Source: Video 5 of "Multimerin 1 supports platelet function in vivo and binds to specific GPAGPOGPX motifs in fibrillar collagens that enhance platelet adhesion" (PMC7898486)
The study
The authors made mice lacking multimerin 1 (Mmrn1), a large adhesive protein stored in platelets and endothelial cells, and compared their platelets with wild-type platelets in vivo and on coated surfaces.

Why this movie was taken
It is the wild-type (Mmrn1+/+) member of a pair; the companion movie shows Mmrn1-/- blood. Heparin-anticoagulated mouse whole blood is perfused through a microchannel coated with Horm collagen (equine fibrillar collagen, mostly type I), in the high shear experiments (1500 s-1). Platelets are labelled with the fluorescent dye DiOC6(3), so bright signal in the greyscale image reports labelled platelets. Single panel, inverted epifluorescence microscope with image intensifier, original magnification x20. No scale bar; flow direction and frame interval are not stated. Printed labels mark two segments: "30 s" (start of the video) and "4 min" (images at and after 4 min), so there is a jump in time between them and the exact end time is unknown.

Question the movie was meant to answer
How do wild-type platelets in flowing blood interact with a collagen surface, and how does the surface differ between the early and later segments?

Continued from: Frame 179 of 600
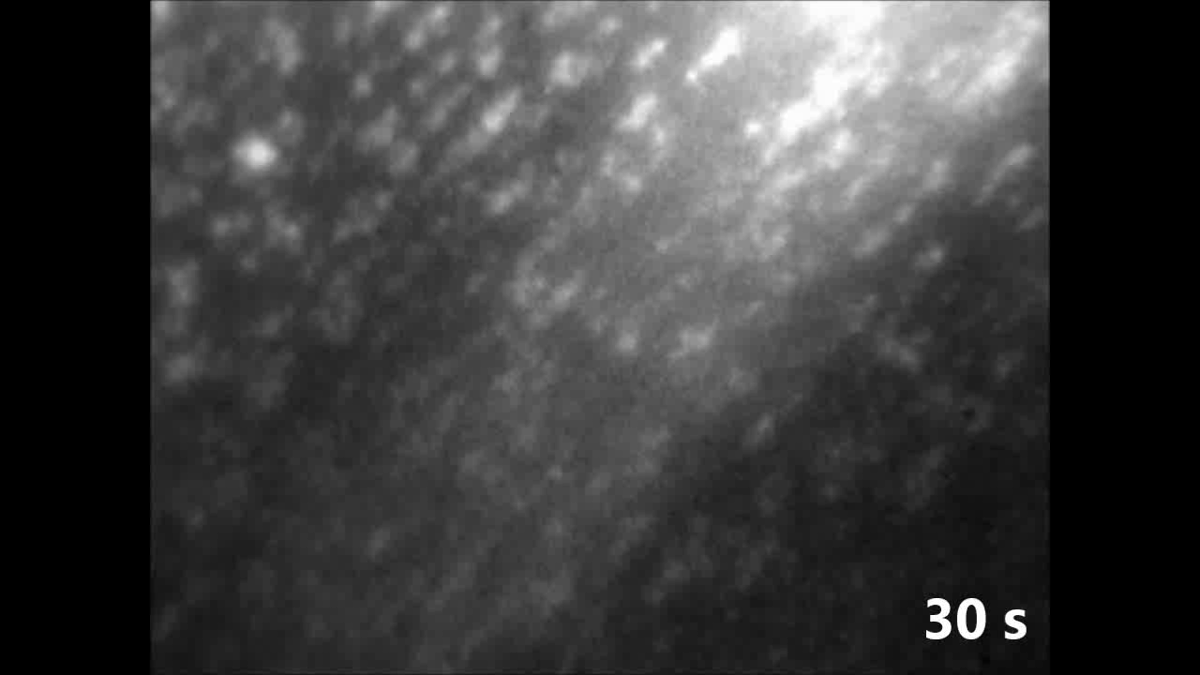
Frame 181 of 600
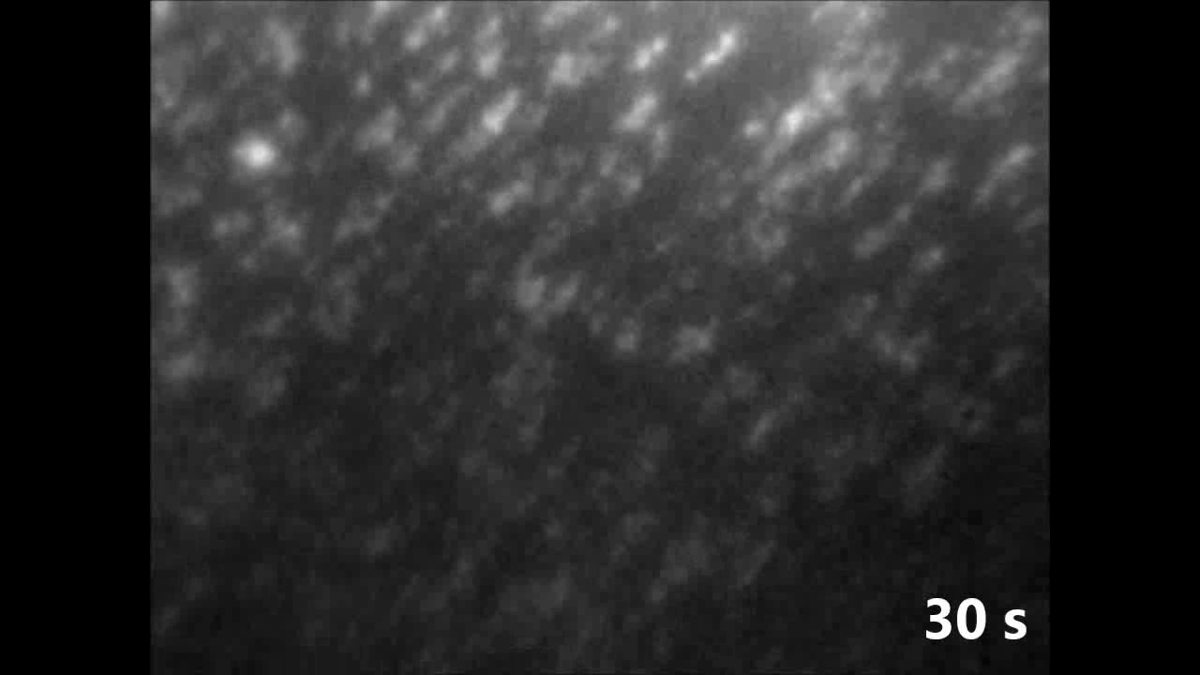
The second pulse of labelled material has been swept out of view, leaving the arrested platelets where they were. The long glow disappears in one step to a new camera image. If playback is near real time, that step is about 0.1 s. A leukocyte rolling on the surface, typically at tens of micrometres per second in other systems, would barely have moved, so this source was probably travelling freely in the stream.

The platelets that had merged into saturation can be judged again: they reappear as separate oblique clusters in their former places, so the pulse did not visibly pull platelets away. The small ring-shaped group is different. A compact bright spot now fills the side of it that was open a few images ago, although the haze over it has gone and its neighbours have dimmed. Overlying light would not do that, so a platelet has probably just been caught there, but one image cannot show whether it will stay.

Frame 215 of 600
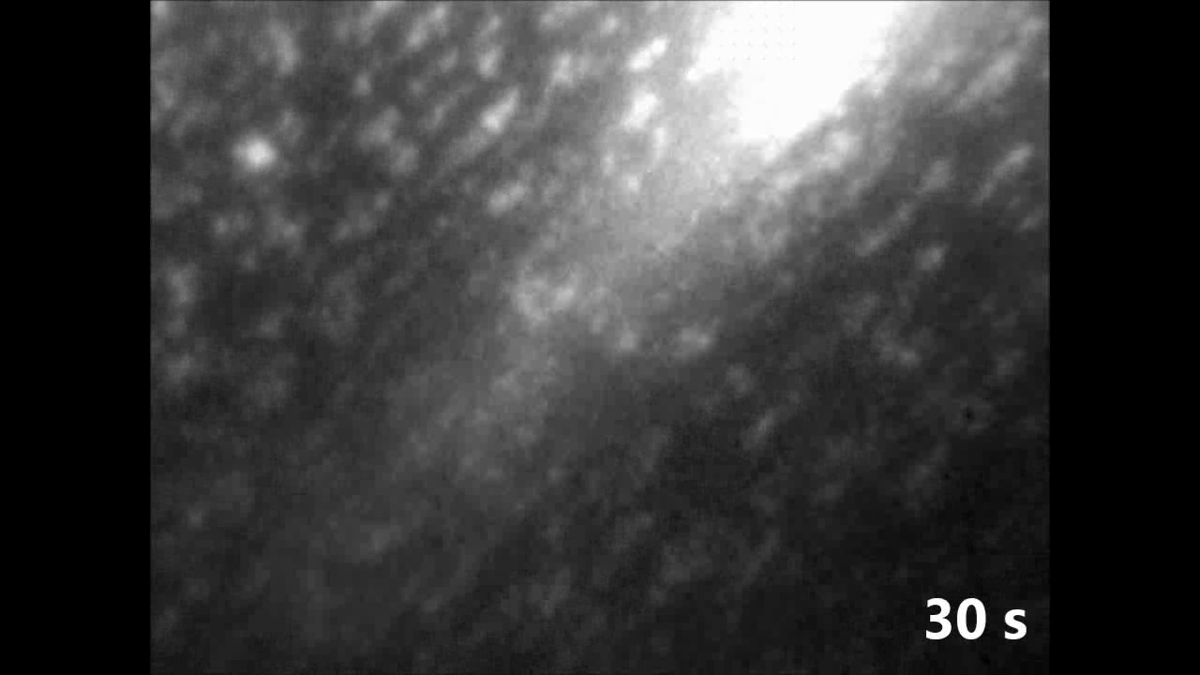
The wild-type platelets hold their places while a newly caught one works its way through the small ring-shaped group. The compact spot that filled the ring's side creeps along the shared axis, away from the best-lit edge, for about a second if playback is near real time, and the ring begins to open behind it. This is the same direction as the earlier creeping spots, so it strengthens the reading of that direction as downstream. GPIb-VWF translocation would look like this, though no receptor is shown.

The larger ring beside a neighbouring bright cluster also changes: a strand of signal appears along its open side around frame 188 and persists, so newly held platelets probably close it. Meanwhile labelled material passes above along several lanes, and the other oblique clusters return unchanged between passages. Recruitment therefore continues, cell by cell, on a layer that is mostly fixed.

The last glow has a saturated core and a fading oblique tail, hiding some clusters beneath. Normal mouse leukocyte counts should send cells past the wall more often than these saturating events appear, so clumps or unusually close leukocytes are better guesses than any passing leukocyte.

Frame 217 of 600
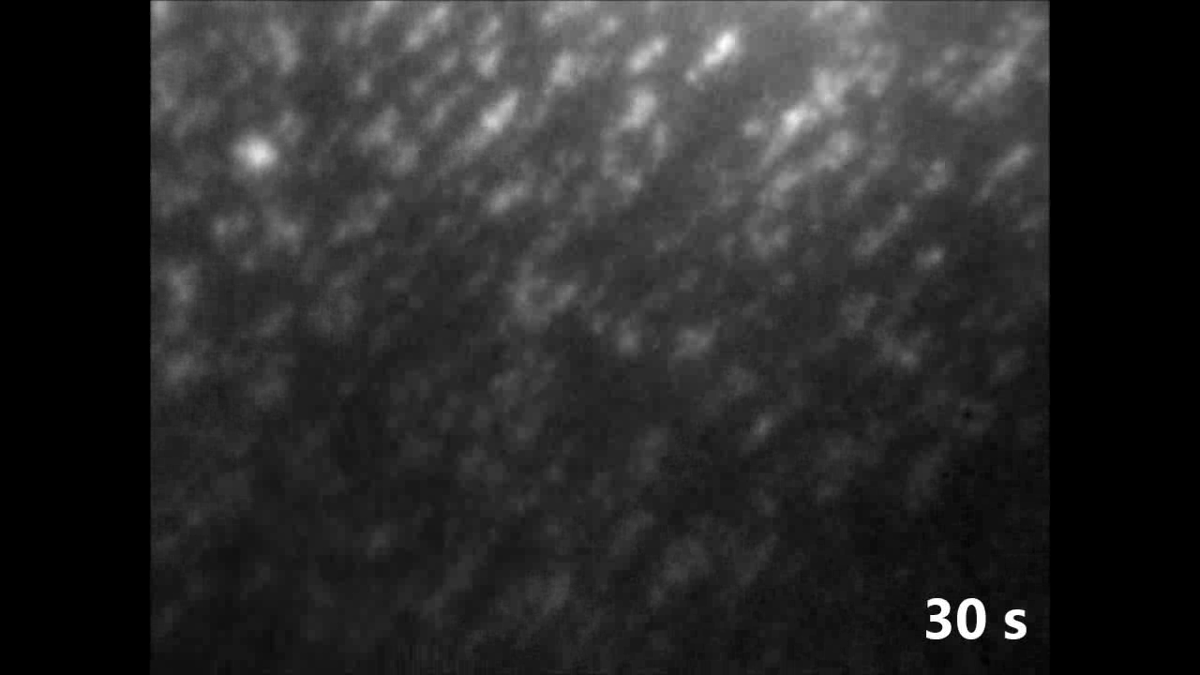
The blood has carried the strongly labelled object away, and the platelets beneath it are still holding to the collagen. The saturated core and its oblique tail vanish in one step to a new camera image. This again favours a clump or leukocyte moving freely with the stream over one arrested or slowly rolling on the surface, though its identity remains unknown.

Where the core hid the surface, separate elongated platelet clusters are exposed, so the passage did not strip that patch or leave an obvious large mass behind. Neighbouring clusters dim without moving, as expected when overlying light is lost.

The spot that was creeping through the small ring now lies near its downstream rim, and the place it left is open again, which fits one platelet moving on weak bonds better than haze. The larger platelet ring keeps its outline with and without the glow, so its members look firmly held. One new image adds little about which receptors hold them.

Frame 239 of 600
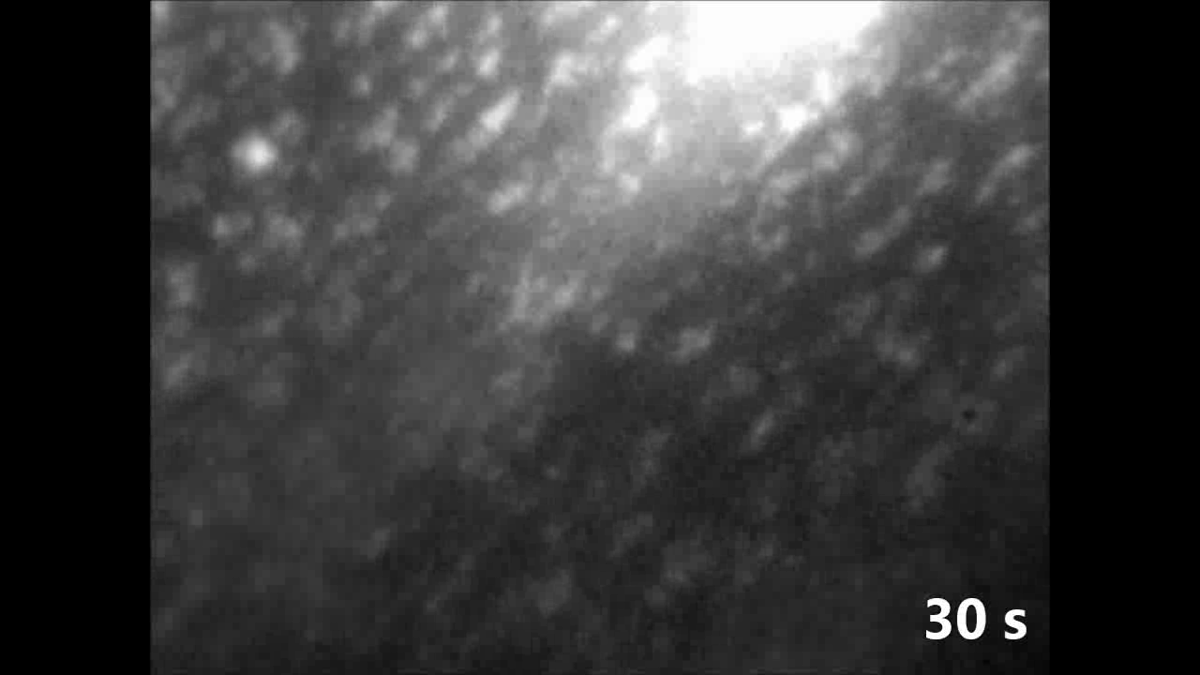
The wild-type platelets stay arrested through a quiet spell of several camera images, under a second if playback is near real time, before the blood carries another strongly labelled object over them. Both ring-shaped groups and the separate oblique clusters persist through the quiet spell, so what little flicker there is looks like haze rather than turnover.

The object's saturated core covers clusters at the same field edge as earlier ones, with a diffuse tail along the shared axis. Outside the core, platelets brighten in place, and the larger ring's bright ends remain recognisable. Attachment directly beneath the core cannot be judged yet.

Cores may recur at this edge because excitation is strongest there, making passing cells saturate the camera only in that region. My earlier argument that such events are too rare for ordinary leukocytes is therefore weak; a leukocyte or a loose platelet clump remains possible. Lasting recruitment or thrombus growth is still not visible.

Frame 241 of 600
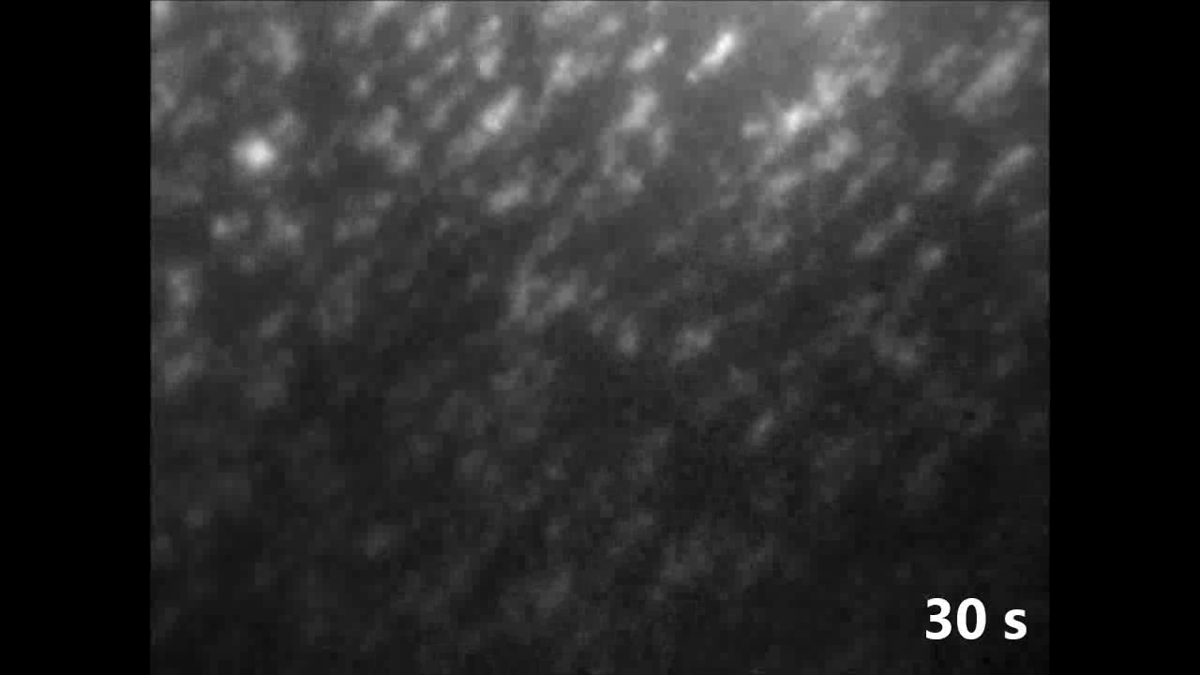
The blood has swept the labelled object away, and the wild-type platelets it covered are still arrested on the collagen. The saturated core and nearly all of its tail vanish in one step to a new camera image, so the source was again probably a free-flowing leukocyte or loose platelet clump rather than a cell slowed by the surface.

Attachment beneath the core can now be judged: separate oblique clusters lie there, including a compact, bright one that may be a small aggregate. The passage therefore left no obvious bare patch or large new mass. Neighbouring clusters dim in place, and the larger platelet ring keeps its outline.

The small ring looks blurred, but the spot that crept through it stays put at the downstream rim, so that platelet has probably gone from translocating to arrested. One new image cannot establish further recruitment or detachment.

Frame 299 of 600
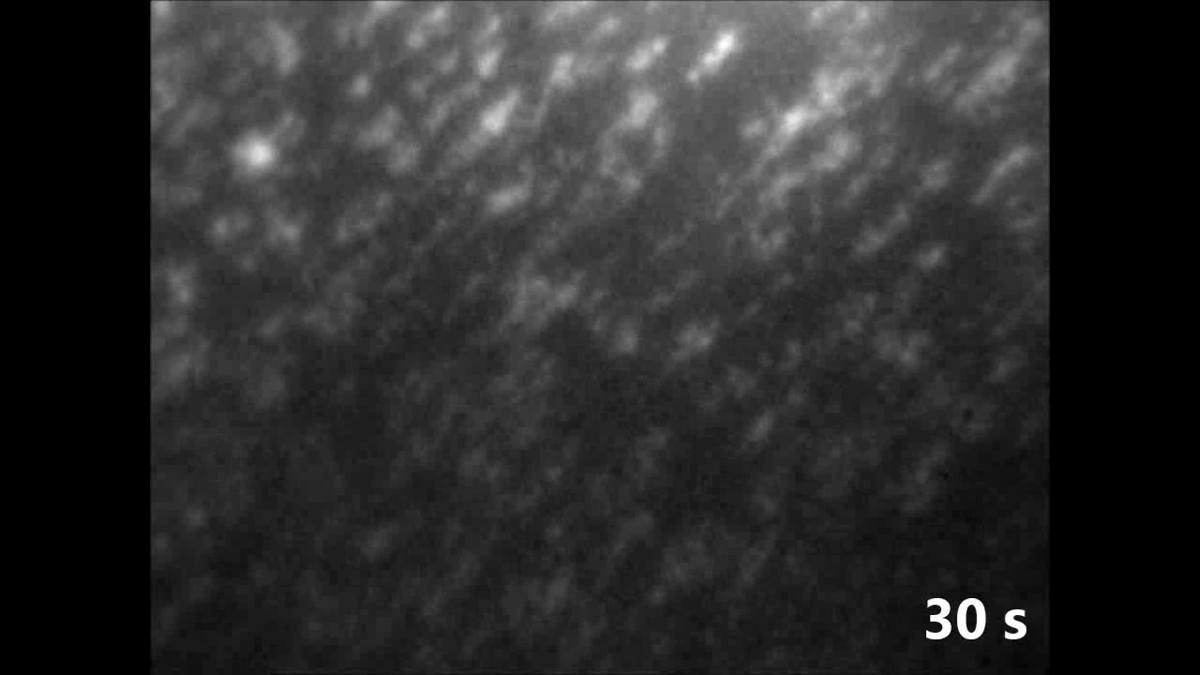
The wild-type platelets stay arrested through roughly 19 more camera images, about 2 s if playback is near real time, and the layer keeps gaining cells. A spot caught just after the interval starts bridges two oblique clusters and stays, and a faint one appears in the dim region around frame 260; other places brighten lastingly and I can find no comparable loss. The platelets that crept earlier, at the tail of a bright cluster and at the rim of the small ring, have not moved again, so they now look firmly held. Labelled material still passes above, and the clusters return in place each time.

The surface has therefore been recruiting throughout these 10 s, mostly beside or downstream of platelets already there, while almost every early cluster persists. In other flow studies, released ADP and thromboxane recruit platelets through αIIbβ3; single captures like these are how such growth would begin, but they do not show the signal.

One bright, rounded body also holds throughout without the oblique elongation of its neighbours. It could be a compact platelet aggregate or an adherent DiOC6(3)-stained leukocyte, and its outline alone cannot decide.

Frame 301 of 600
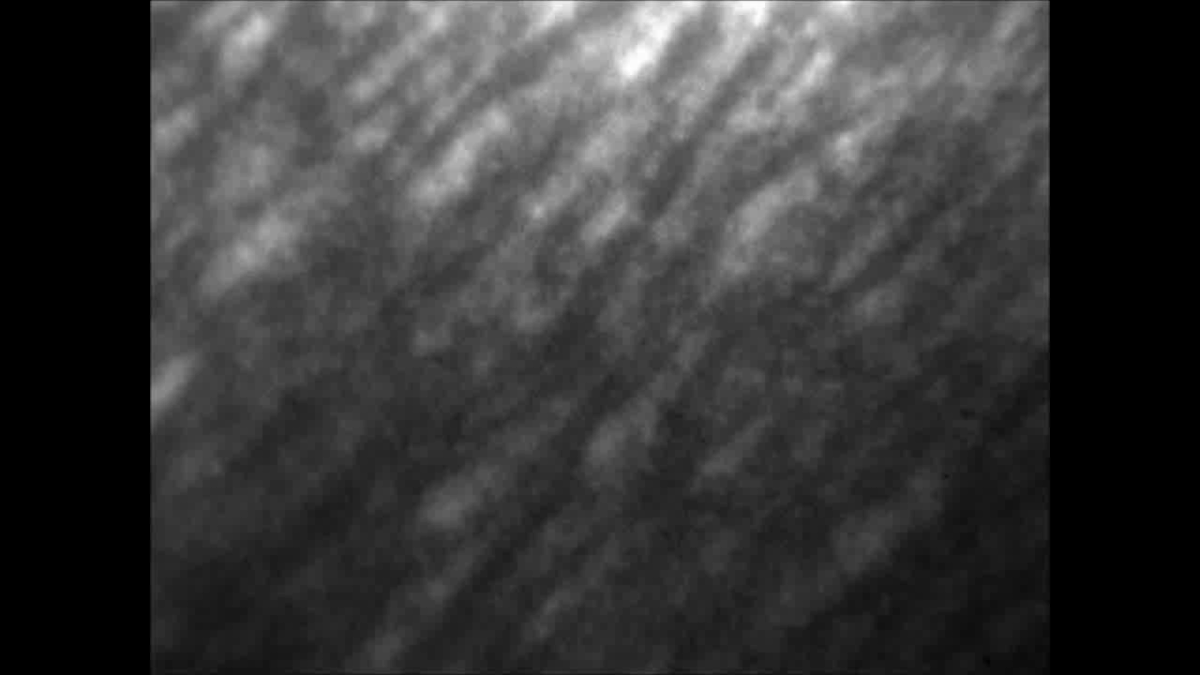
The wild-type platelets have evidently gone from scattered adhesion to building larger aggregates. The "30 s" label disappears and the scene changes in one step, so this is almost certainly the cut to the 4 min segment, although its label is not yet visible. The minutes of growth in between were not recorded, and the change is not a sudden event.

Broad, elongated DiOC6(3)-labelled masses now lie along the shared oblique axis, with dimmer lanes between them, where small separate clusters and rings lay before. Released ADP and thromboxane probably recruited platelets onto those already attached, linked through αIIbβ3 by fibrinogen and VWF, with multimerin 1 a possible contributor. Growth along the flow would explain their shape.

The field is evidently the same, because the masses tend to lie where early clusters lay, more than chance would give. That supports growth on earlier platelets, although I cannot match single clusters to single masses or say which detached. The rounded body is no longer identifiable. Soft outlines fit thrombi rising out of focus, but passing labelled material or a focus change could also blur them, so height and coverage remain uncertain.

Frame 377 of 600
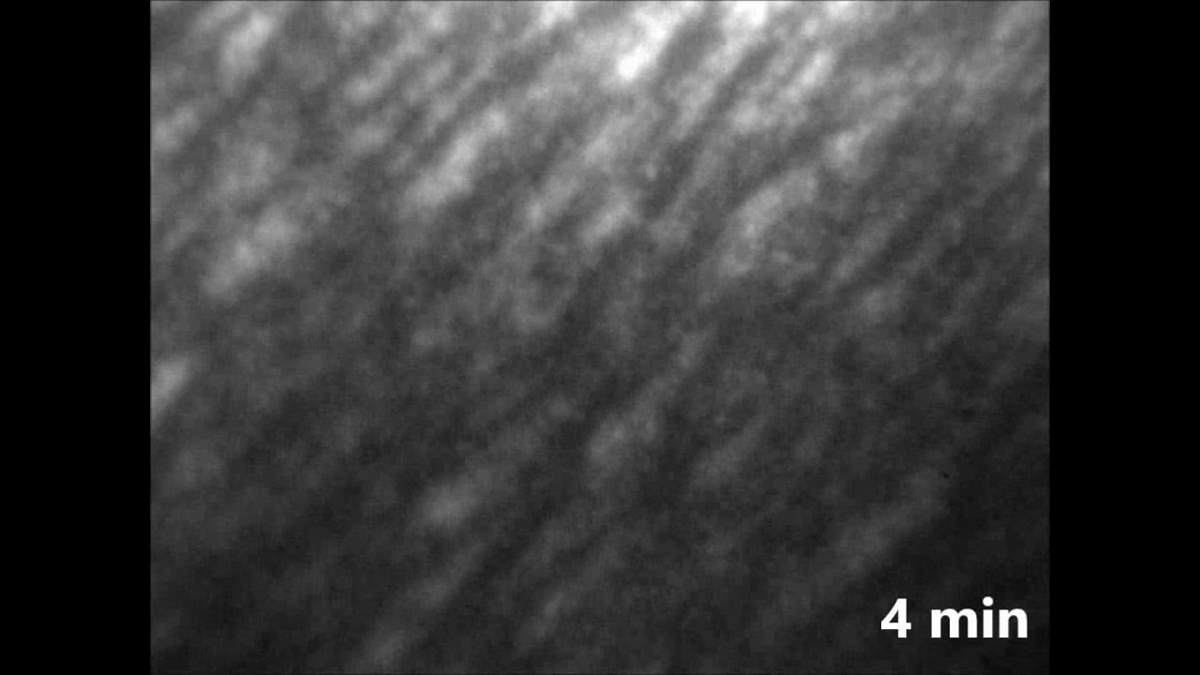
The wild-type platelets now form aggregates that hold together under flow. The "4 min" label confirms the cut to the later segment, and the same broad, elongated DiOC6(3)-labelled masses keep their places throughout, about 2.5 s if playback is near real time. That makes passing labelled material, which I had left open, an unlikely source of them. Their persistently soft outlines still fit thrombi rising above the focal plane, although a focus offset would look similar, so height remains unproven.

In other systems, αIIbβ3 bridges of fibrinogen and VWF hold such thrombi together at this shear; whether multimerin 1 adds to that needs the knockout comparison. One mass at the best-lit field edge brightens in a step near the end, which may be a platelet joining. One mass brightens only briefly, and fine texture within several varies no more than haze and image noise would allow. No break-up or embolus is clear, and build-up is slow over these seconds.

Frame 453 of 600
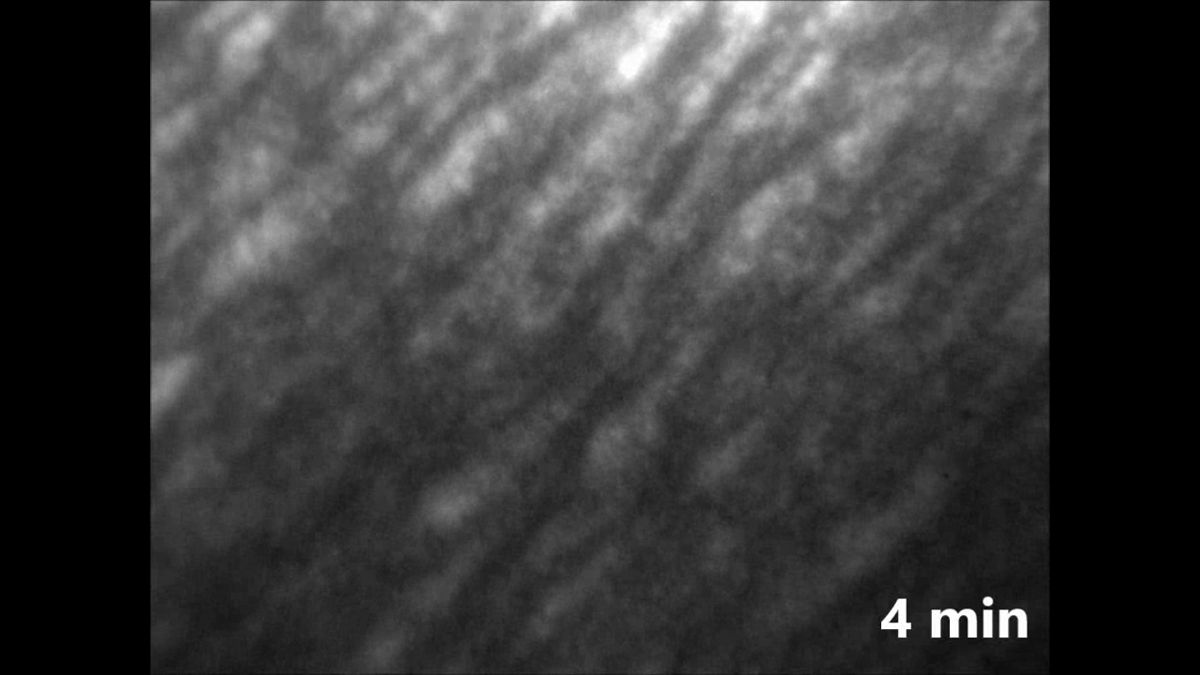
The wild-type aggregates stay anchored and cohesive for about another 2.5 s if playback is near real time, making roughly 5 s in the later segment without a clear embolus. The same elongated DiOC6(3)-labelled masses keep their places and outlines, so both their grip on collagen and the platelet-platelet bonds within them, probably αIIbβ3-mediated, withstand the flow at this timescale.

The aggregates are still taking on platelets in small numbers. A compact spot appears at the margin of a mass near the side of the field around frame 434 and stays, and a narrow aggregate near the best-lit edge brightens over a few images and keeps the gain. Such additions outnumber losses. The whole field also brightens slightly, but lanes and masses rise together, so I do not count that as thrombus growth.

The dimmer lanes persist, with no neighbouring aggregates seen to merge. They could be collagen with few platelets or a thin platelet layer dimmed beside thicker masses; out-of-focus light prevents a choice.

